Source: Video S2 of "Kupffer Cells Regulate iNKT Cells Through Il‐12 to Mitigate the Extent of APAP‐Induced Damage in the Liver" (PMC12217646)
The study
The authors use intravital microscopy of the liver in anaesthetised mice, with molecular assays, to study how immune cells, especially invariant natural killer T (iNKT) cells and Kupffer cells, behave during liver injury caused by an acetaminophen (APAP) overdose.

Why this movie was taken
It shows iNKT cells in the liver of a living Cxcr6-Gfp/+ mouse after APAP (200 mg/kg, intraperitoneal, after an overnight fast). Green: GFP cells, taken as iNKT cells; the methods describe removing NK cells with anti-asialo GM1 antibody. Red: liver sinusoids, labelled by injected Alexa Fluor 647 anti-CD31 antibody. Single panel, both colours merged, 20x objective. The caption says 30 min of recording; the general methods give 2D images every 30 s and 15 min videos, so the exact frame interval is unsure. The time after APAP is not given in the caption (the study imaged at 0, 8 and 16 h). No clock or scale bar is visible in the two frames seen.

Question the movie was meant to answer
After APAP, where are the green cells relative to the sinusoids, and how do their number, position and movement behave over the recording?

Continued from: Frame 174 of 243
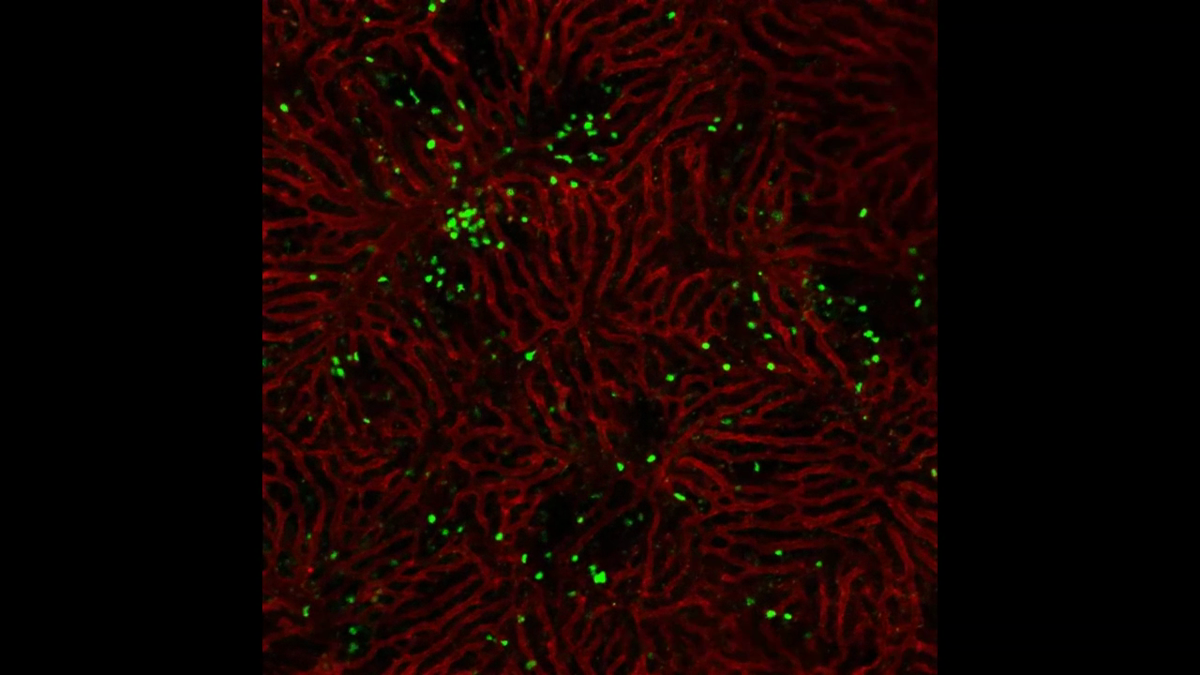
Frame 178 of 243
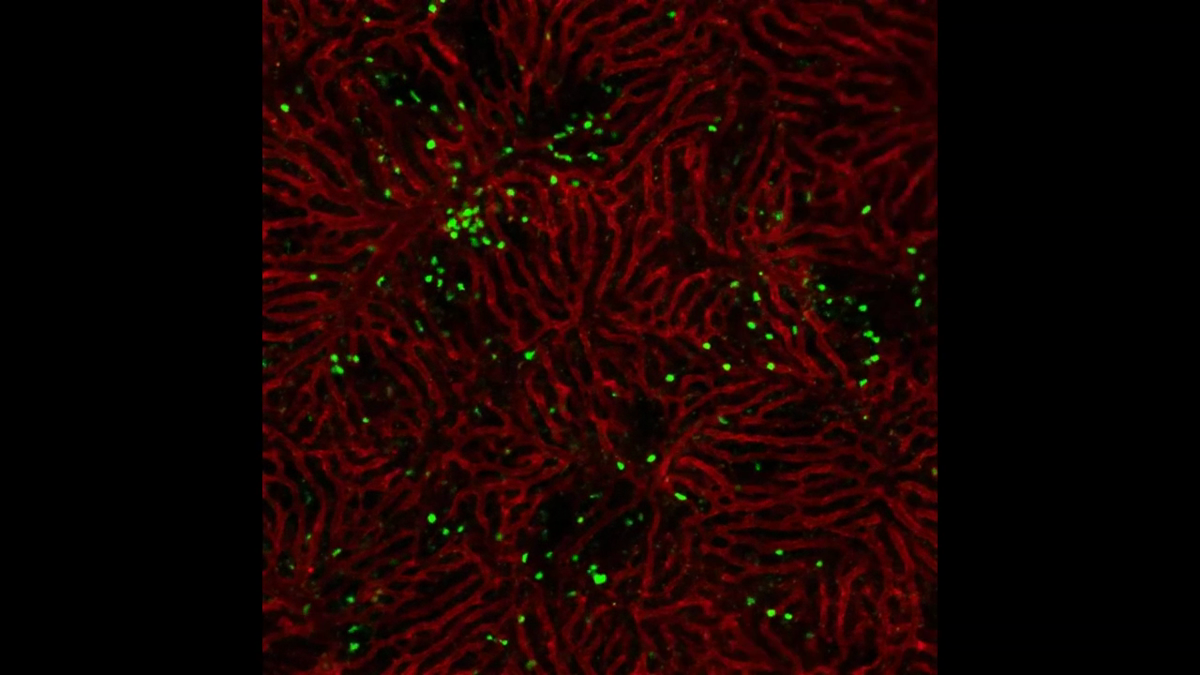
Most GFP cells stay attached, and cells that look ready to crawl keep failing to commit. Below the looser group, the cell that had lengthened pulls in and shifts back toward the group by about half a body length while the three compact cells hold still, so its earlier onward shift was local probing. The solitary cell beyond the upper-right hub stretches and tilts slightly again, and a member of the looser group narrows into a rod in place. Near the long parallel sinusoids, a dim cell curves into a crescent, perhaps fitting itself to a vessel wall. Working actin without net travel fits lymphocytes held by adhesion, though the holding signal is not visible.

Several scattered cells fade and one at the field's edge brightens in place as CD31 also sharpens, so depth change explains these better than exit or recruitment. The elongated cell outside the lower hub has paused, and the sinusoidal network remains continuous.

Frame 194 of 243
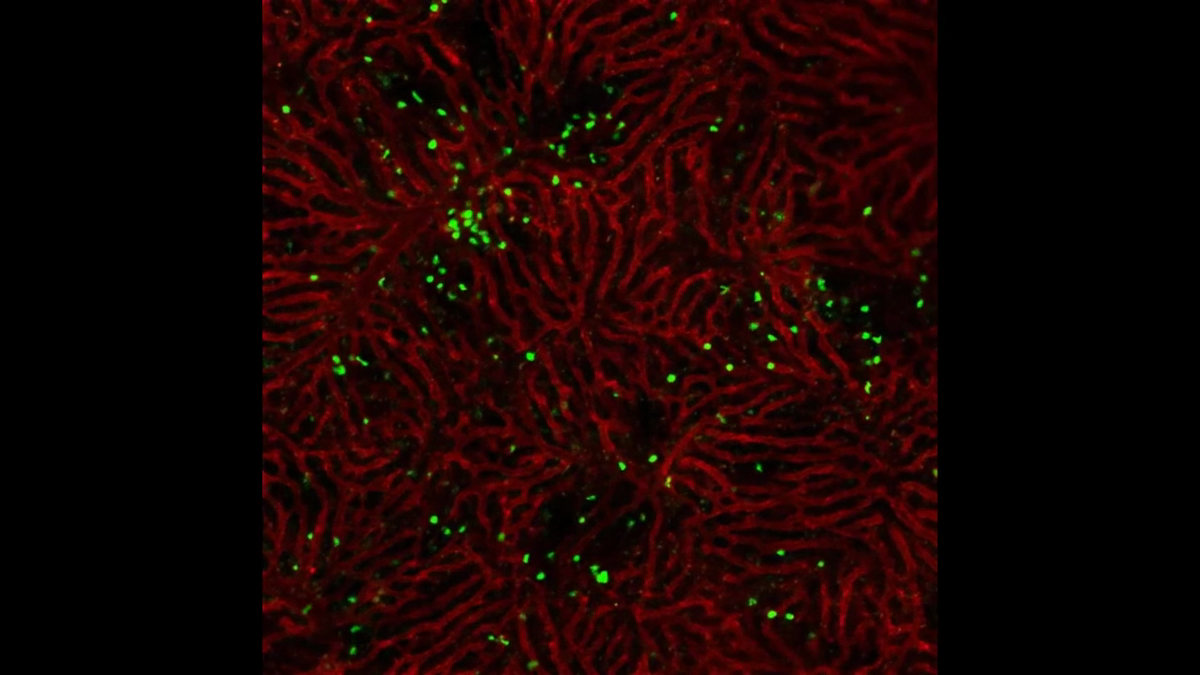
A few GFP cells now turn probing into short crawls, while most stay adherent. At the hub-side edge of the looser group, one cell creeps away from its neighbours by about a body length and ends forked, as if extending two competing protrusions. The elongated cell outside the lower hub resumes its return and reaches the hub, shrinking and dimming, probably as it follows the vessel out of focus; its neighbour on the adjoining sinusoid draws in toward the hub too, over a shorter distance.

To the right of the group above the densest one, a member of the group's edge crawls out by about two cell widths and brushes past an isolated cell. Movement there is therefore outward, a local departure and brief encounter, not recruitment. The group's arc of cells breaks up and regroups, while the looser group's narrowed rod rounds up in place. These differing directions give no sign of a pull shared by the whole field.

The three compact cells hold, for about 18.5 min, so stable adhesion and slow crawling coexist along the same continuous CD31-labelled network.

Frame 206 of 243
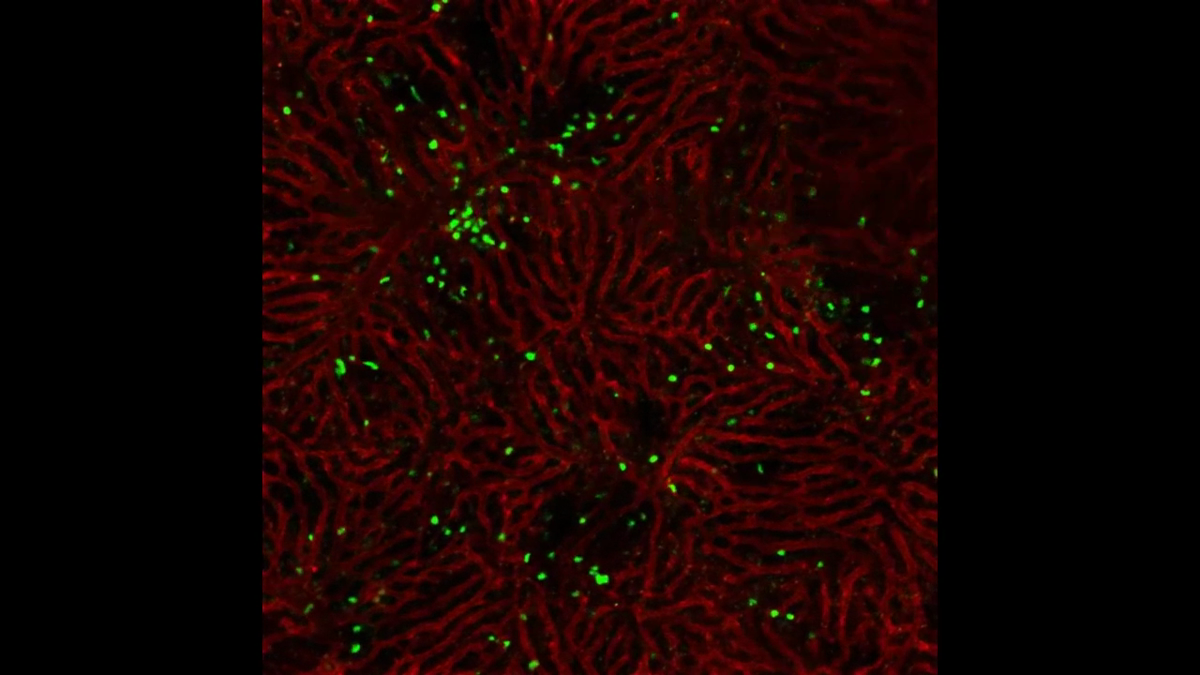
Most GFP cells stay adherent while a few creep along the sinusoids, still without a direction shared across the field. Two cells on adjoining sinusoids beside the lower hub, which had both drawn in toward it, now move outward again: the fainter, on the side toward the looser group, lengthens and advances by roughly a body length in about 3 min, while the elongated one only begins to edge out. Such back-and-forth travel over the same stretch of vessel fits confined local probing better than following a steady gradient. The cell that left the group above the densest one crawls on outward by another body length and dims.

In the left clump, two cells close up while the third stretches out and shifts slightly away, so contacts there remain reversible. Beyond the looser group's right side, an irregular cell rounds up almost in place. The forked cell fades without choosing a path visible here.

The three compact cells hold, now for about 21.5 min. CD31 around the upper-right hub and beyond drops abruptly, and the solitary cell there dims with it. That sudden joint loss suggests local tissue movement out of focus, not endothelial damage or cell departure.

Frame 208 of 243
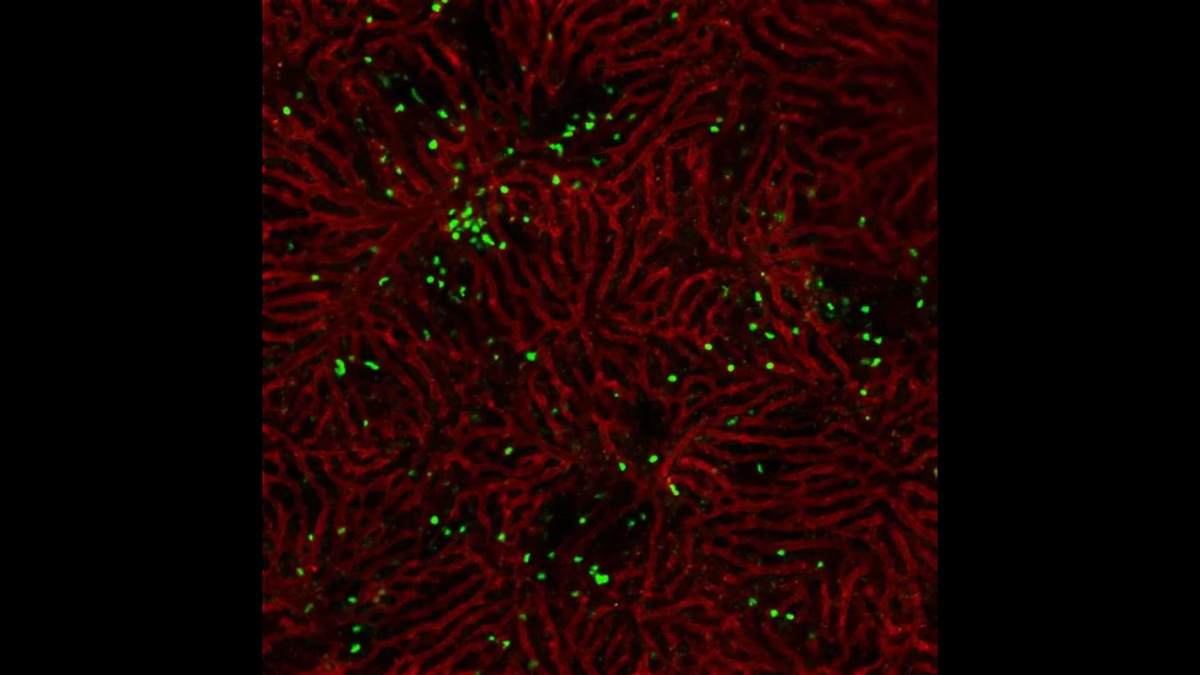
The endothelial network beyond the upper-right hub proves intact: its CD31-labelled sinusoids return together, in their former layout, within one imaging step. Endothelium that had been lost or had shed its CD31 could not rebuild in about 30 s. This supports the earlier reading that the tissue briefly moved out of the focal plane, perhaps with breathing or heartbeat. CD31 also sharpens more modestly elsewhere, so the shift was probably wider but uneven.

The GFP cells barely respond to this movement. The solitary cell beyond that hub is still at its site, the three compact cells hold, and the dense group keeps its arrangement, as expected of cells attached to the tissue and carried with it. At the lower end of the right-hand group, one flattened cell shortens into a compact form almost in place, though refocusing may contribute. No GFP cell clearly arrives, leaves or completes a crawl.

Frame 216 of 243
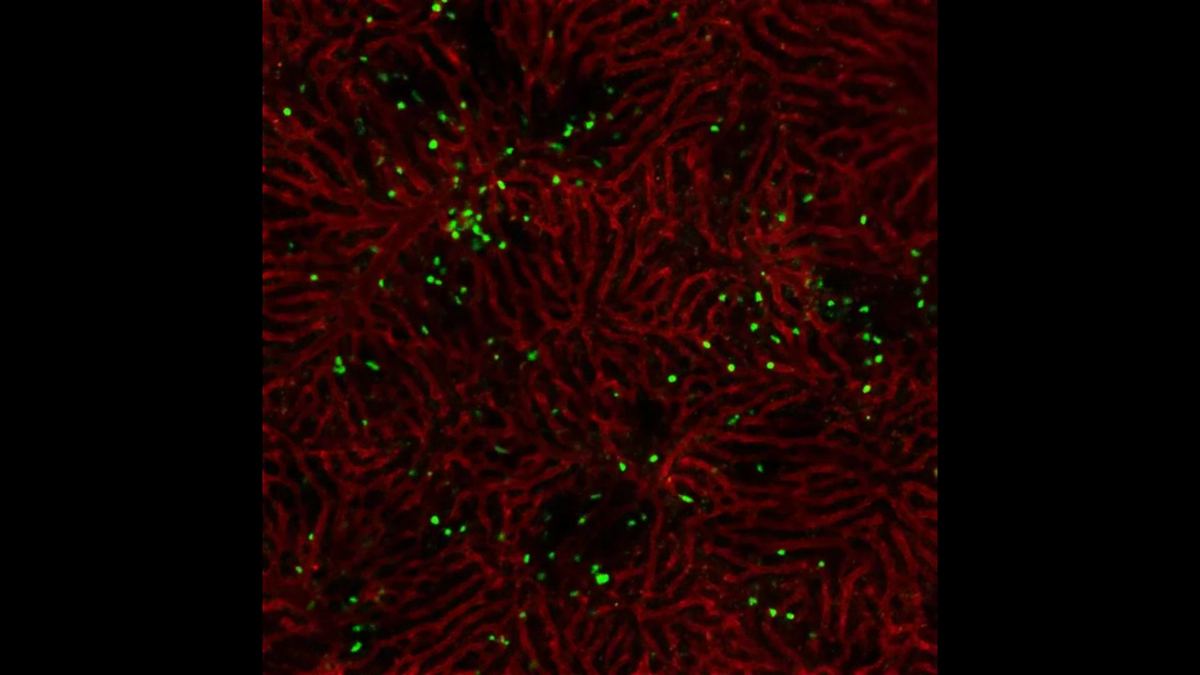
The GFP cells stay mostly adherent, but the one that kept reversing outside the lower hub now commits to another outward run. It stretches into a rod and moves away from the hub by about one and a half cell widths, steadily, while compact cells nearby hold still. This takes 2 min, so if a compact cell is about 8 µm wide it travels roughly 7 µm per min, somewhat faster than on its first outward trip but slower than the quicker cells in the same study's untreated liver, which cover nearly a cell width every 30 s. The cell's crawling machinery works; its reversals probably reflect intermittent, confined motility.

Along the sinusoids below the dense group, a crescent-shaped cell rounds up in place. Farther down, a compact cell flattens and edges less than a body length sideways as it dims, so part of that change may be depth.

The left clump, part of the dense group and an isolated cell between them dim together at the end, which fits a local focus shift better than departure. The three compact cells hold, now for about 24 min, and the CD31-labelled network stays continuous.

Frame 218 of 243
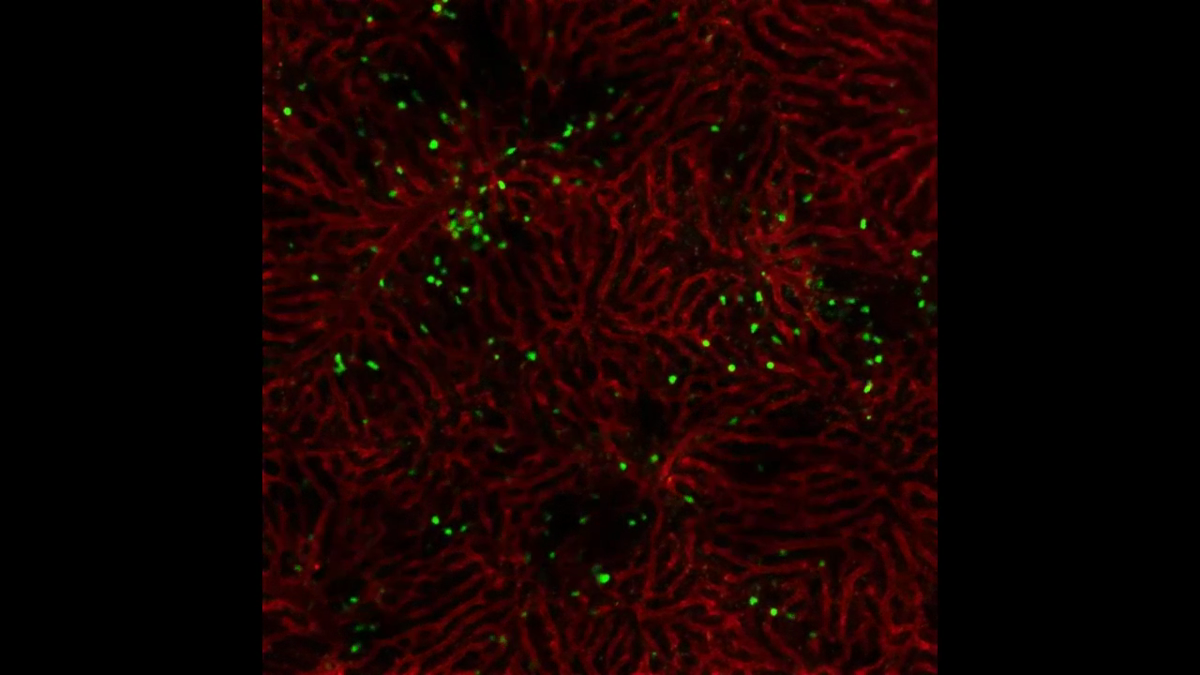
The tissue shifts in depth in one abrupt step, while the GFP cells ride with it and stay at their sites. CD31-labelled sinusoids change sharpness across the field, and a broad channel beside the dense group stands out more clearly. Scattered cells around and below the lower hub fade at the same time, so a new optical section explains this better than cell loss or endothelial damage.

The left clump and its isolated neighbour brighten again, confirming that their earlier dimming was not departure. Two members of that clump now look joined into one long shape, probably renewed contact, though depth may blur the gap between them. Above the dense group, a compact cell becomes rod-shaped nearly in place, which fits polarisation without travel.

The cell running outward from the lower hub looks shorter and dimmer with little further advance, so whether its run has ended is unclear. The three compact cells hold, and no group clearly gains or loses members.

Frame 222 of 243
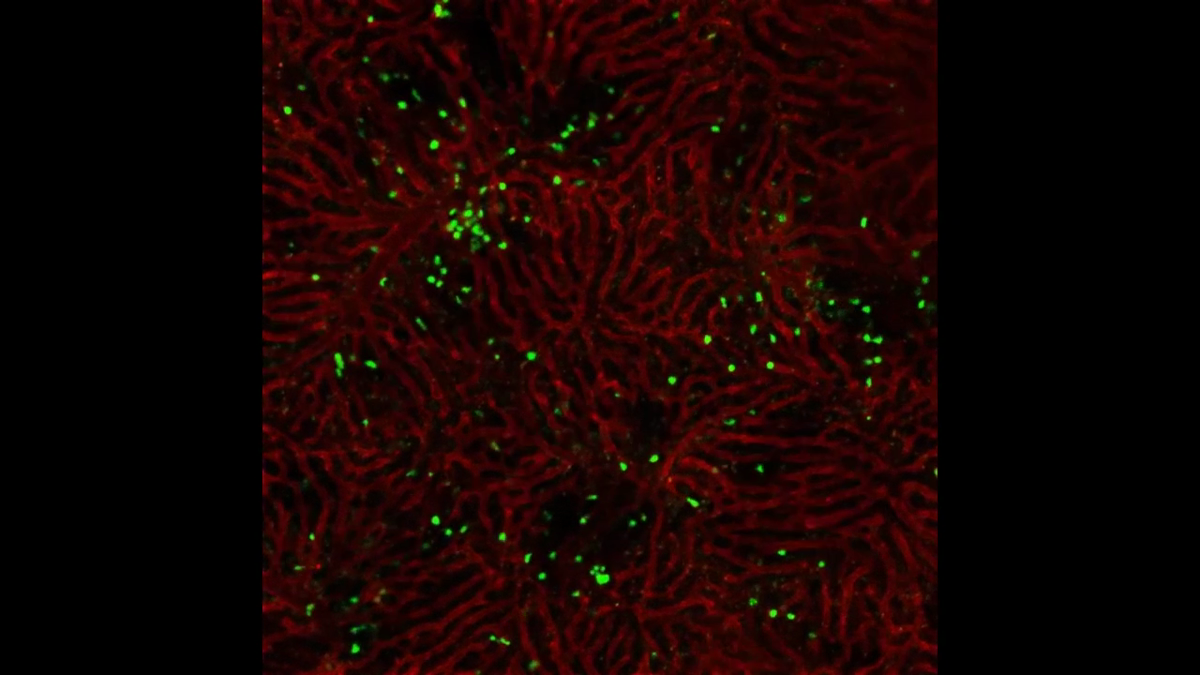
The GFP cells around the lower hub were still there when they seemed to fade: many brighten again together at or near their earlier sites, so the apparent rise in number is refocusing, not recruitment. Below the dark patch, a blurred bright spot resolves again into the tight cluster of cells that stood there before the shift, so its neighbours also rode out the focus change in place.

The runner outside that hub becomes rod-shaped again but advances only a fraction of its length. Its run has therefore slowed or paused, while it keeps the polarised form of a crawling lymphocyte.

Two of the three compact cells hold exactly. The third, which had stayed put for about 24 min, slides several micrometres along its sinusoid, still less than its own width, so its attachment may be loosening. In the left clump, two members still look joined, which makes real contact likelier. CD31 fades beyond the upper-right hub while the solitary cell there stays bright and in place. That patch has lost focus before and recovered, so endothelial damage is an unlikely explanation.

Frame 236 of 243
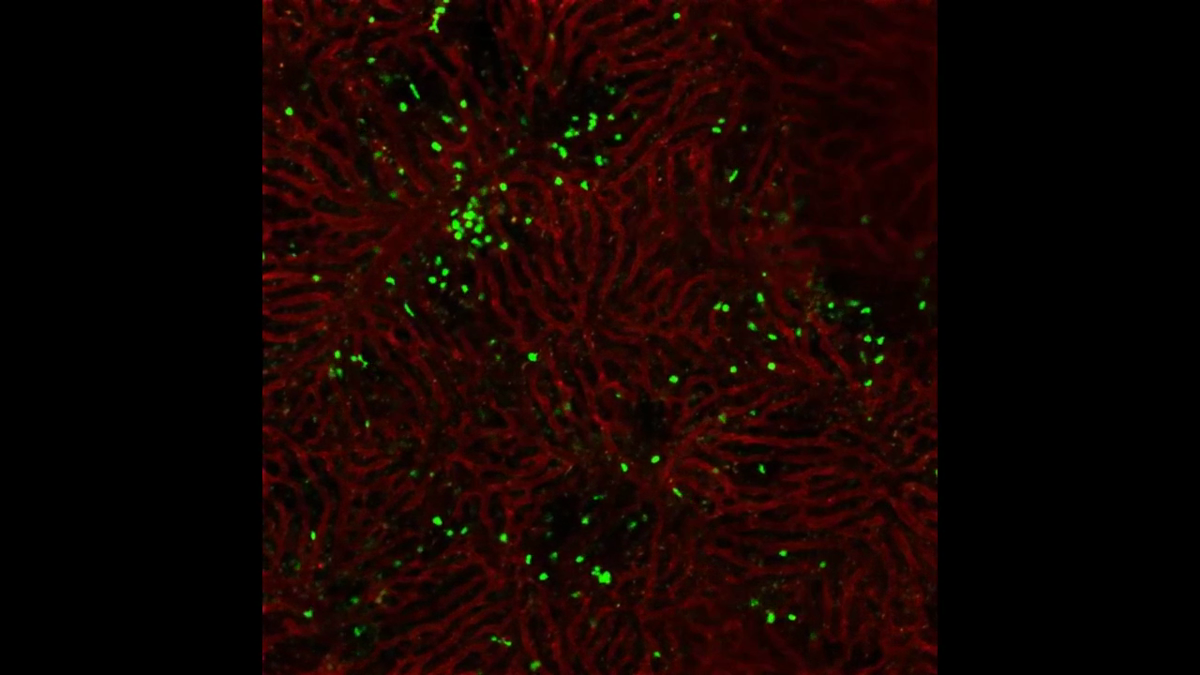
Long adhesion can end abruptly: one of the three compact cells, fixed on its sinusoid for about 24 min and already starting to slide, leaves its site within a single 30-s step. In that same image a compact cell of similar size appears about four cell widths away, touching the cell that had forked earlier, and stays beside it. It is probably the same cell, although no image shows it in transit. The implied speed, several times that of the quicker cells in untreated liver, would be too fast for ordinary crawling and suggests it detached, was carried by blood and lodged or adhered again. The other two compact cells hold.

Crawling elsewhere remains intermittent and reversible. The runner outside the lower hub gives up its outward course and slides back toward the hub by about two cell widths in 3.5 min, still rod-shaped, so the earlier run was one leg of local back-and-forth probing. Left of the upper-right hub, a faint cell stretches and crawls along a sinusoid as it comes into focus.

More cells appear promptly in the upper group while CD31 and the solitary cell beyond the upper-right hub fade together. That pairing fits tissue tilt better than recruitment or endothelial loss. The joined pair in the left clump separates, so any contact was temporary.

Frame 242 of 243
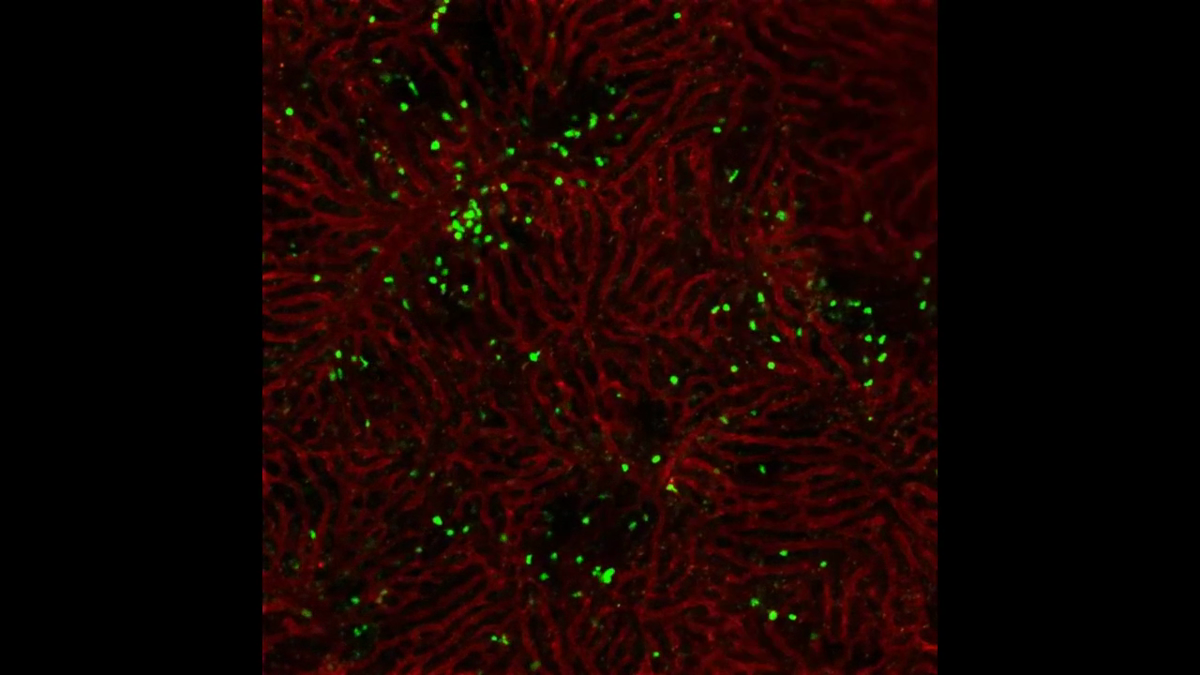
The runner outside the lower hub completes its return: it shortens from a rod, reaches the hub end of its sinusoid and ends bright and irregular there, back at the place where it has turned before. It has now been driven outward and back repeatedly along the same short stretch, so it is motile but confined.

The endothelium beyond the upper-right hub proves intact again: its CD31-labelled sinusoids begin to return in their old layout, and the solitary cell brightens with them at its earlier site. Two other GFP cells near that hub and at the field's edge also brighten without a path in, so the tissue is tilting back into focus and the apparent gain is not recruitment. In the newly formed pair left of the looser group, one cell edges away and opens a small gap, so that contact was brief too.

Two of the original three compact cells still hold, about 30 min since the first note. Across the field about four sites in five are still occupied after 5 min, against fewer than one in three in the same study's untreated liver, where cells patrol. Sustained adhesion with intermittent, confined crawling therefore dominates here, with no clear net gathering; APAP is the likely reason, but this compares one recording of each.

